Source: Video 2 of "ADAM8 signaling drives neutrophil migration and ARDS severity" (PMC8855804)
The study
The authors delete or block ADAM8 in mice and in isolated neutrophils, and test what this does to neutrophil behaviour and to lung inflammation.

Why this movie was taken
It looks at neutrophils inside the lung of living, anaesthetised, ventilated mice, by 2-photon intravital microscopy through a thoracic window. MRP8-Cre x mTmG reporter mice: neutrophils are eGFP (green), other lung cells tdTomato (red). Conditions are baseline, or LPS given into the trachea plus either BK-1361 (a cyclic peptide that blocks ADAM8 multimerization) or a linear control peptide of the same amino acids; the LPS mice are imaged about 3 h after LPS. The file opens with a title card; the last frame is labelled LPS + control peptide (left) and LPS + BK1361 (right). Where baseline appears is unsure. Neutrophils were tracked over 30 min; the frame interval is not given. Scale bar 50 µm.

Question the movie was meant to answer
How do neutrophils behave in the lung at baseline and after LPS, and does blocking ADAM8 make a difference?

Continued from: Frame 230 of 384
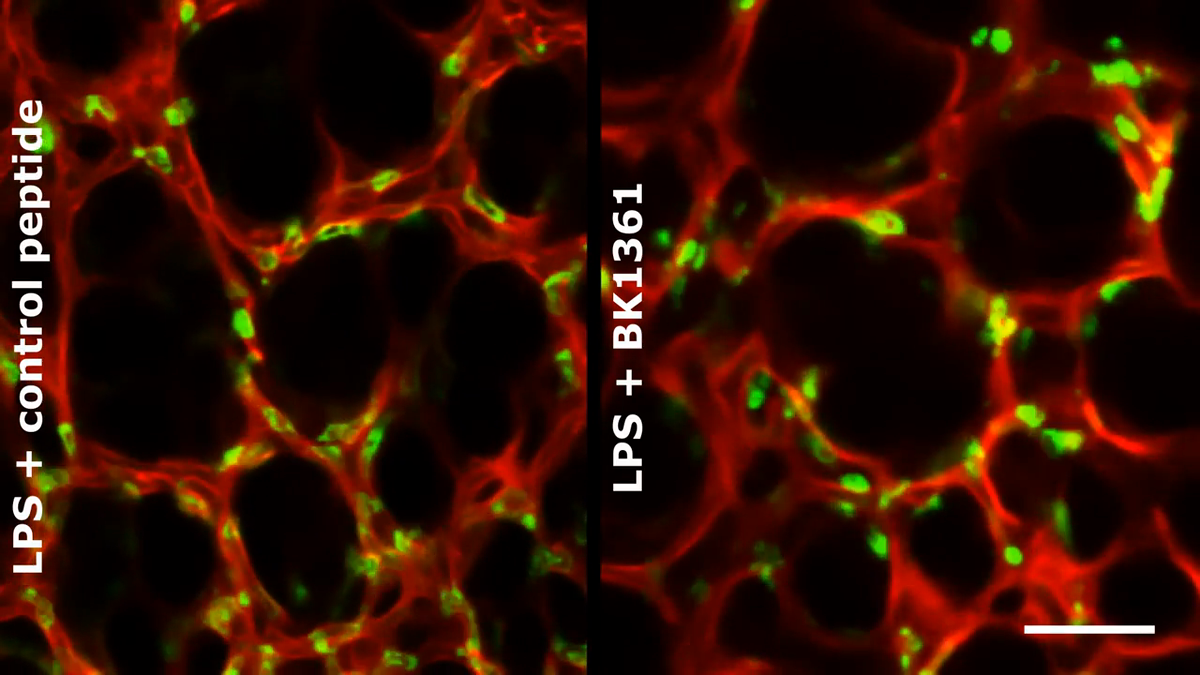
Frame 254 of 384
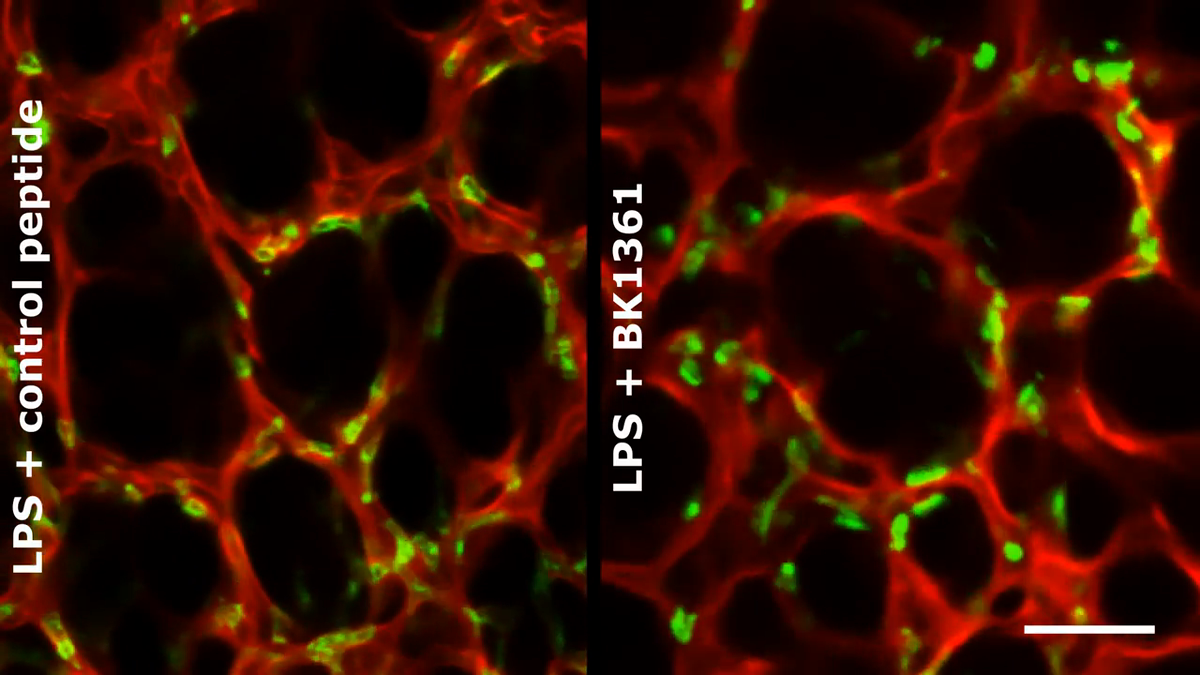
Neutrophils in the BK-1361 lung again converge, touch and spread apart, so with ADAM8 blocked they keep forming contacts that do not last. The pair by the junction right of the central alveolus merges, then joins the long-lodged group on the right wall. This larger cluster persists briefly, then thins into a string along the wall, with a patch left beside it. On the upper wall, the flattened body I took for one adhering neutrophil draws in and then parts into two. One half spreads thinly along the wall and slides more than 20 µm before fading; the other rounds up and crawls about 25 µm the opposite way. Cells leaving one site in opposite directions fit active crawling better than carriage by flow.

Cells gather again at the top of the descending septum, form a bent chain, then separate. Repeated gathering at the same site favours a shared capillary route or local attractant over chance meetings, and still gives no sign of self-amplifying swarming.

Control neutrophils are also turning over. The group around the upper-left alveolus mostly disperses, the long-lodged left-wall cell elongates and tapers away over several steps, and new cells line the right-hand alveolus. Focus may add to this, but the two lungs now change their occupied sites by similar amounts.

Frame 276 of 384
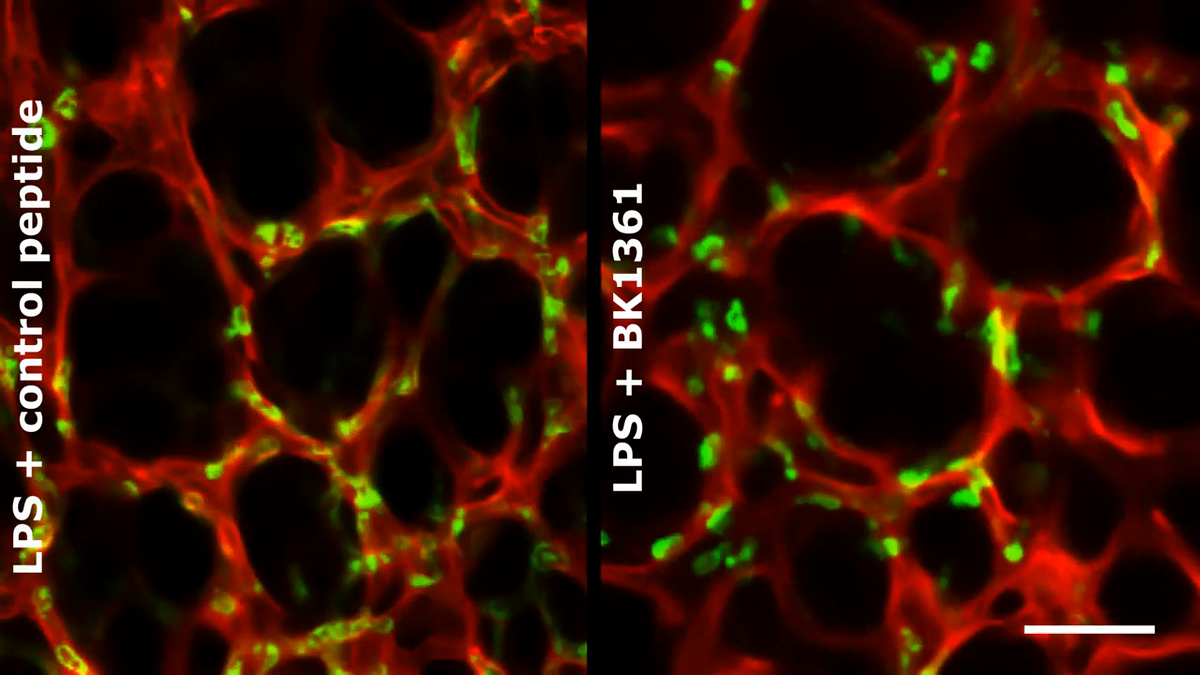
Neutrophils in the BK-1361 lung now use the same wall one after another, which supports a shared capillary route or a local attractant. The elongated cell on the central alveolus's lower wall crawls to the right-hand junction, bends onto the adjoining wall and then slows there. Behind it, a second neutrophil appears, stretches along the same wall and covers about 20 µm in the same direction, nearly reaching it. Below, two cells on the descending septum draw into a clump that shrinks to one compact patch, another contact that does not last.

The right-wall string gathers back into a dense group, so this site holds cells repeatedly even with ADAM8 blocked. A round neutrophil on the small alveolus below stays lodged, while the far alveolus's right wall loses most of its signal.

In the control lung, a cell at the upper-right junction lengthens and advances about 20 µm up the septum. At the corner above the central alveolus, ring-outlined neutrophils collect into a tight group of three that holds to the end of the interval, so control cells cluster too. Others emerge on the central alveolus's left wall, possibly through focus. Single-cell steps look alike, and the two lungs change their occupied sites to a similar extent here.

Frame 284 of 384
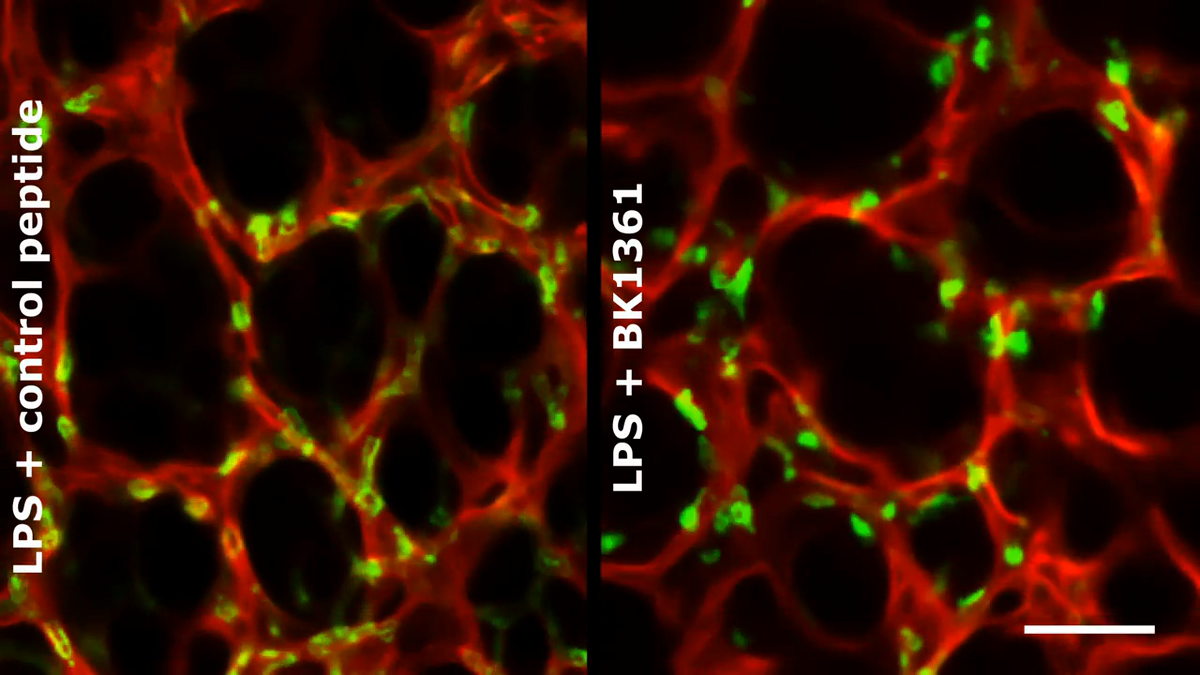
Neutrophils in the BK-1361 lung reach the shared junction but only pause there, so it works more as a waypoint than a permanent trap. Below the central alveolus, signal gathers at the right-hand junction into a dense body that bends along the descending septum, stays about 15 µm long, then late and quickly shrinks to one compact patch. The following cell dims along the wall; whether it joined the junction or left focus is unclear, which weakens my one-after-another reading.

The right-wall string splits into a cell on the septum and a neighbour beside it, which then press together, while the cell above rounds up and stays. To the left, separate neutrophils converge into larger branched shapes, probably by contact, and one elongates along a wall. The round lodged cell still holds.

Control neutrophils mostly keep their sites, and the group at the corner above the central alveolus stays together. Below that alveolus, the clump at the junction loosens step by step, leaving a long cell beside the small airspace. Septal detail shifts too, so focus may contribute. The cause of the difference remains unresolved.

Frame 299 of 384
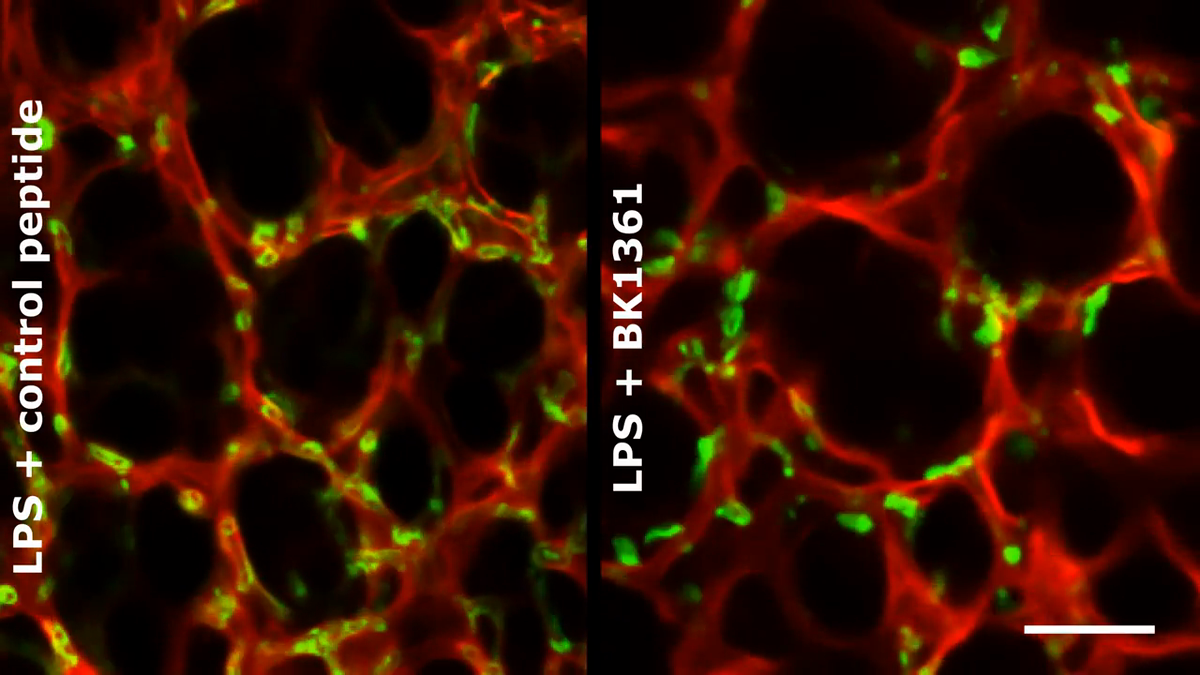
Neutrophils in the BK-1361 lung now crawl along the same walls in more than one direction, which favours active crawling over passive carriage by blood flow. At the junction below the central alveolus, the compact patch swells, then stretches back along the lower wall and moves roughly 10–15 µm away from the junction, opposite to the earlier travellers. This strengthens the waypoint reading, although contact between cells there makes identity only probable.

Left of the alveolus, one neutrophil elongates and climbs roughly 15 µm along a septum over several steps, then slows. Above it, a branched cell gathers into a compact body and ends in line with a second. On the right wall, the cell I described as rounded up and staying loosens late into an irregular outline and joins a crowded group. The round lodged cell still holds.

In the control lung, the corner group holds while the long cell beside the small airspace shortens and several ring-outlined cells become distinct above the central alveolus. Septal detail shifts repeatedly, so focus may explain part of this. Occupied sites change about as much as in the blocked lung, so whether weaker adhesion frees the blocked cells remains untested.

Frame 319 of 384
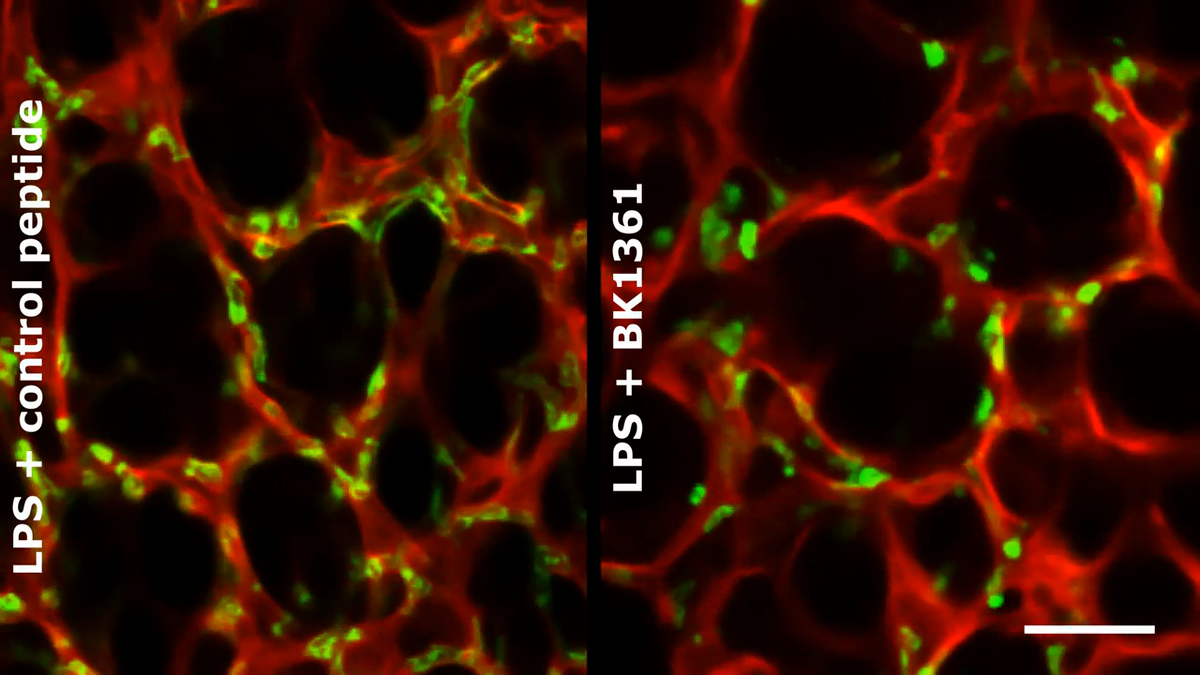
Neutrophils in the BK-1361 lung keep disbanding and regrouping along the walls, so with ADAM8 blocked their contacts still form and still prove temporary. On the central alveolus's lower wall, the elongated neutrophil thickens into a rod about 20 µm long, holds this form for several steps, then quickly gives way to separate patches. The rod may therefore have been two cells aligned in one narrow path. A compact body is left farther from the right-hand junction, consistent with travel away from it, though identity is uncertain.

The crowded right-wall group first separates sideways, then late thins into a string along the septum, while another neutrophil settles on the wall below and elongates. On the opposite side, cells crowd together and one climbs roughly 15 µm. The round lodged cell still holds.

Most control neutrophils keep their sites, but two crawl. A flattened one hugging the airspace face of the central alveolus's left wall climbs about 20 µm step by step and may lie inside the alveolus. On the opposite wall, a lengthening cell or pair parts and one body moves up about 20 µm. More sites turn over in the blocked lung, which fits weaker holding or more frequent crawling.

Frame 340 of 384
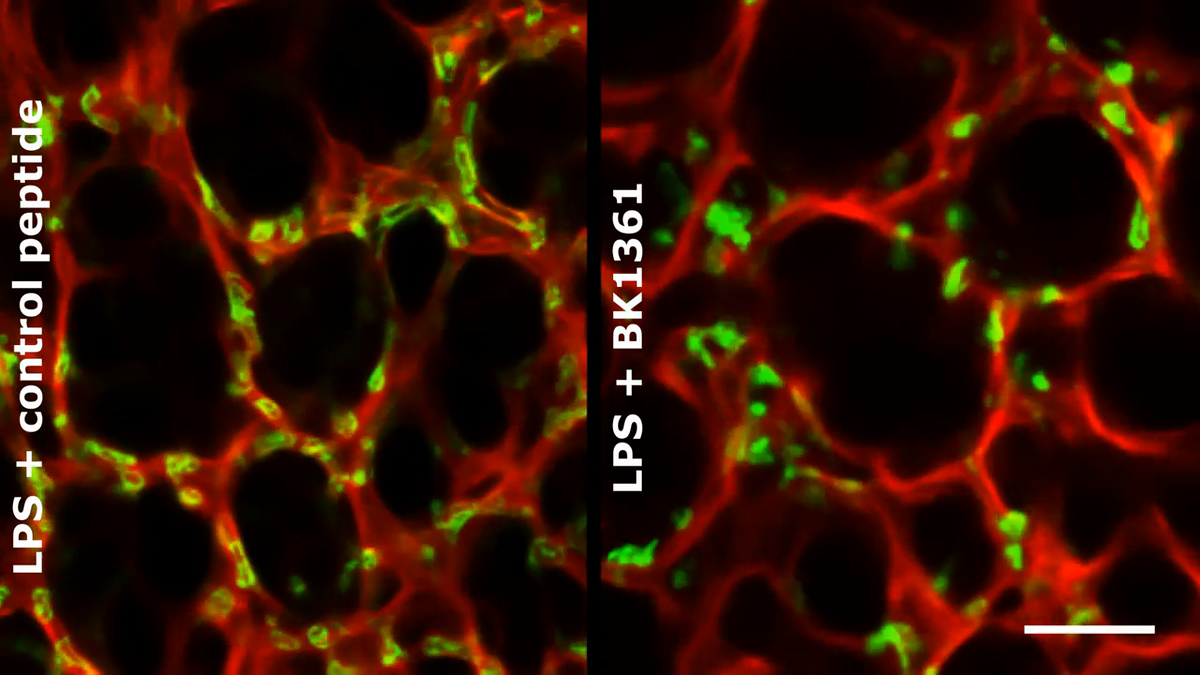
Neutrophils in the BK-1361 lung gather at one site while dispersing from another, so ADAM8 blockade still permits clustering. At the upper-left junction beside the central alveolus, scattered neutrophils first drift apart along the wall, then draw together in a few steps into a lobed clump nearly 20 µm across. Several cells probably share a local attractant or a capillary bottleneck, and the clump is too recent to call swarming.

On the lower wall, the compact body gives way to a string that pulls back toward the left junction, while a separate cell to its right slips below the wall and fades, by crawling away or leaving focus. The lower right-wall cell, lodged at first, thins and goes as another appears on the descending septum beside the round lodged cell; a transfer is possible but unproven. A neutrophil near the right-hand junction instead settles, lengthens and stays, so some holding persists in the presence of BK-1361.

The control lung shows its clearest crawl. On the upper-left septum, a hooked neutrophil stays put for half the interval, then sends a thin extension down the wall and draws its body about 25 µm after it, toward the corner group. That group holds, and most other control cells keep their sites.

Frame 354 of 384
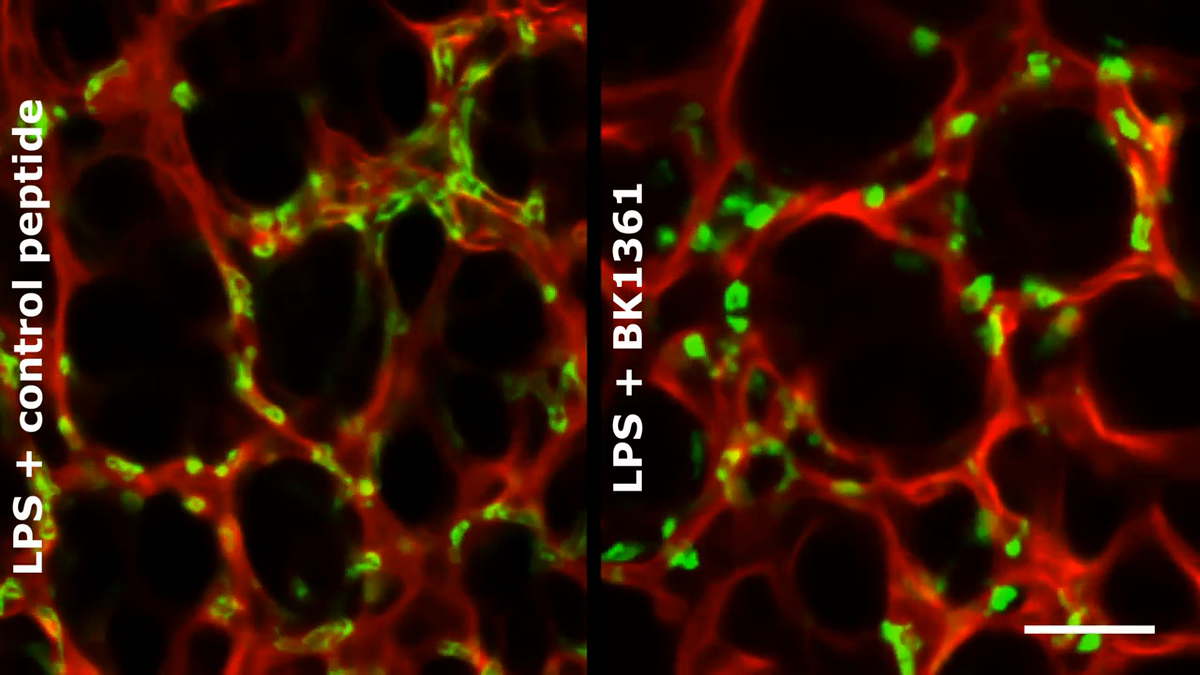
Neutrophils in the BK-1361 lung break up the clump they had just formed beside the central alveolus, so clustering there was brief and did not become swarming. The clump holds for a step, then comes apart over the next few, leaving one cell stretched along the upper wall and others scattered behind it. This again fits a shared bottleneck or weak, passing attraction.

Just below, the branched group splits quickly: one neutrophil stays compact while another separates, reaches the alveolus's left wall, elongates and ends as two bodies, probably two cells in file. Neighbouring cells thin out as others line a small airspace, but that space opens as septal detail changes, so depth contributes.

On the descending septum, the upper cell of the stacked pair fades while the long-lodged round one stays exactly where it was. A different neutrophil enters late from below, beside the tiny airspace nearly 20 µm away. Holding and departure thus occur side by side. Cells on the right-hand alveolus's far wall still hold.

Control neutrophils mostly keep their sites; one appears midway on an upper septum and persists. Turnover stays greater with ADAM8 blocked, but still without separating weaker adhesion from more frequent crawling.

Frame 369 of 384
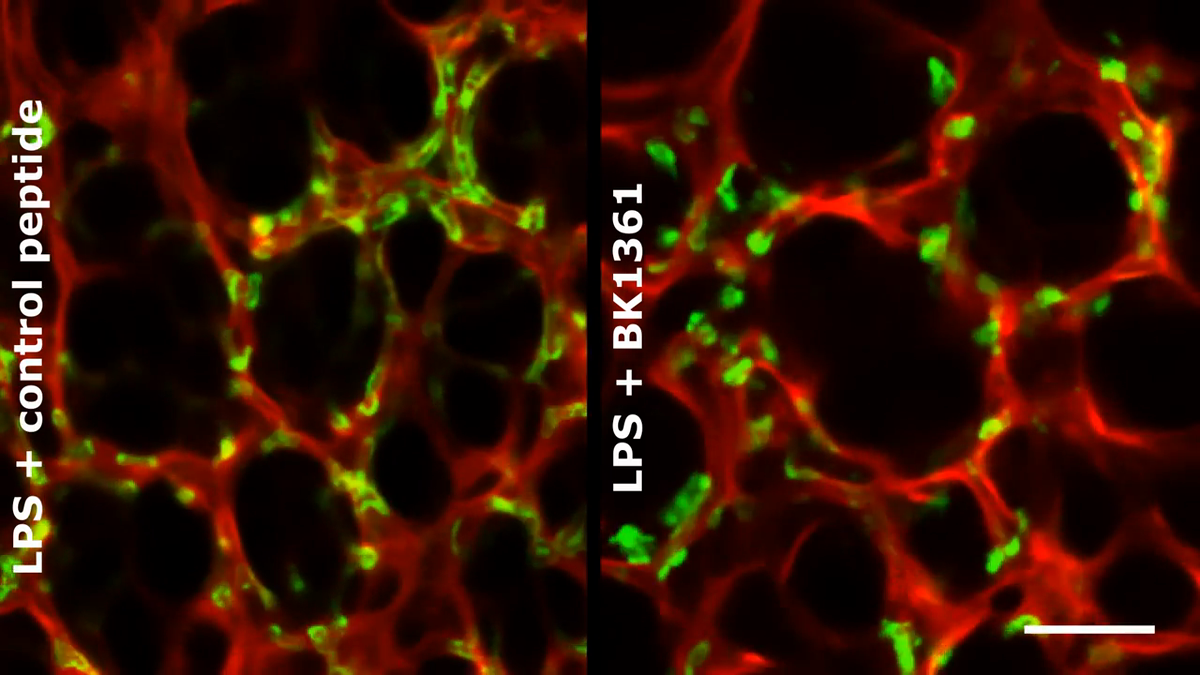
Neutrophils in the BK-1361 lung form one gathering that lasts and another that does not, so contacts under ADAM8 blockade are not always fleeting. Left of the central alveolus, a faint cell beside a septum is joined by others over the first few steps, and together they make a rod about 20 µm long that then holds. A second clump thickens nearby late. Adhesion to a shared surface or a local attractant could hold them. The rod borders a dark airspace, so some cells may be intra-alveolar, but an unfocused wall could look the same.

On the alveolus's left wall, the cells in file link with those above into a chain of ring-outlined bodies, then separate again within a few steps. Below its right wall, a neutrophil elongates and climbs roughly 15–20 µm up the septum to the junction, where it merges with the wall signal; a separate cell just above the junction brightens and stays in place.

Control neutrophils gather too. Below the central alveolus, two bodies joined by a thin strand draw together at the junction into a lobed clump about 20 µm across, while most others keep their sites. Blockade therefore looks compatible with both movement and holding, which argues against a complete loss of adhesion.

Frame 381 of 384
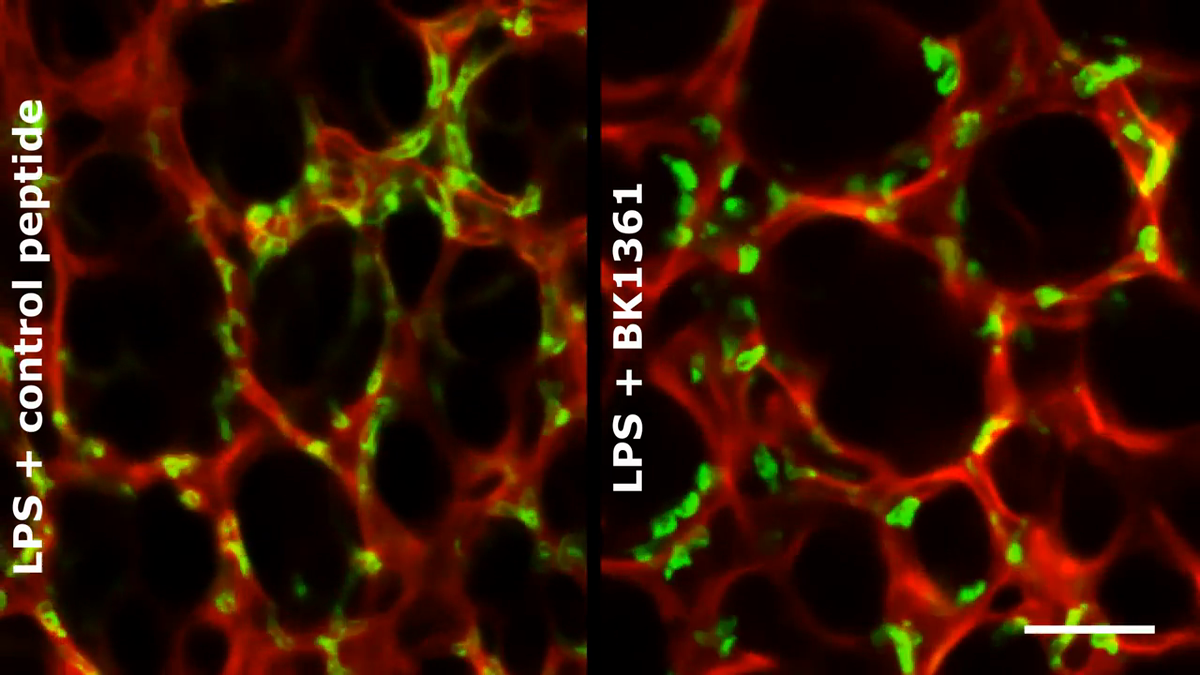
Neutrophils in the BK-1361 lung keep polarising, crawling and holding side by side near the movie's end. One probably leaves the central alveolus's upper-right junction, advances 15–20 µm along the upper wall, gathers into a large bright body, then late and quickly thins, by flattening or leaving focus. Left of the alveolus, another elongates, slides roughly 13 µm down a septum over the first few steps, then stops and stays: one cell switching from movement to holding.

The rod holds its form, then loosens late into a file of ring-outlined neutrophils, so it was several cells in contact; they remain neighbours without fusing into a growing cluster. A compact cell appears quickly beside the small lower alveolus and changes shape in place; whether it is in the airspace or on the wall is unclear.

In the control lung, the clump at the junction below the central alveolus comes apart over several steps, one cell moving off along the wall and others stretching up the septum beside the small airspace. The corner group above stays crowded. Clusters therefore form and dissolve, or persist, with active ADAM8 as well. Site turnover is slightly greater in the blocked field, but one field per condition cannot establish the cause.

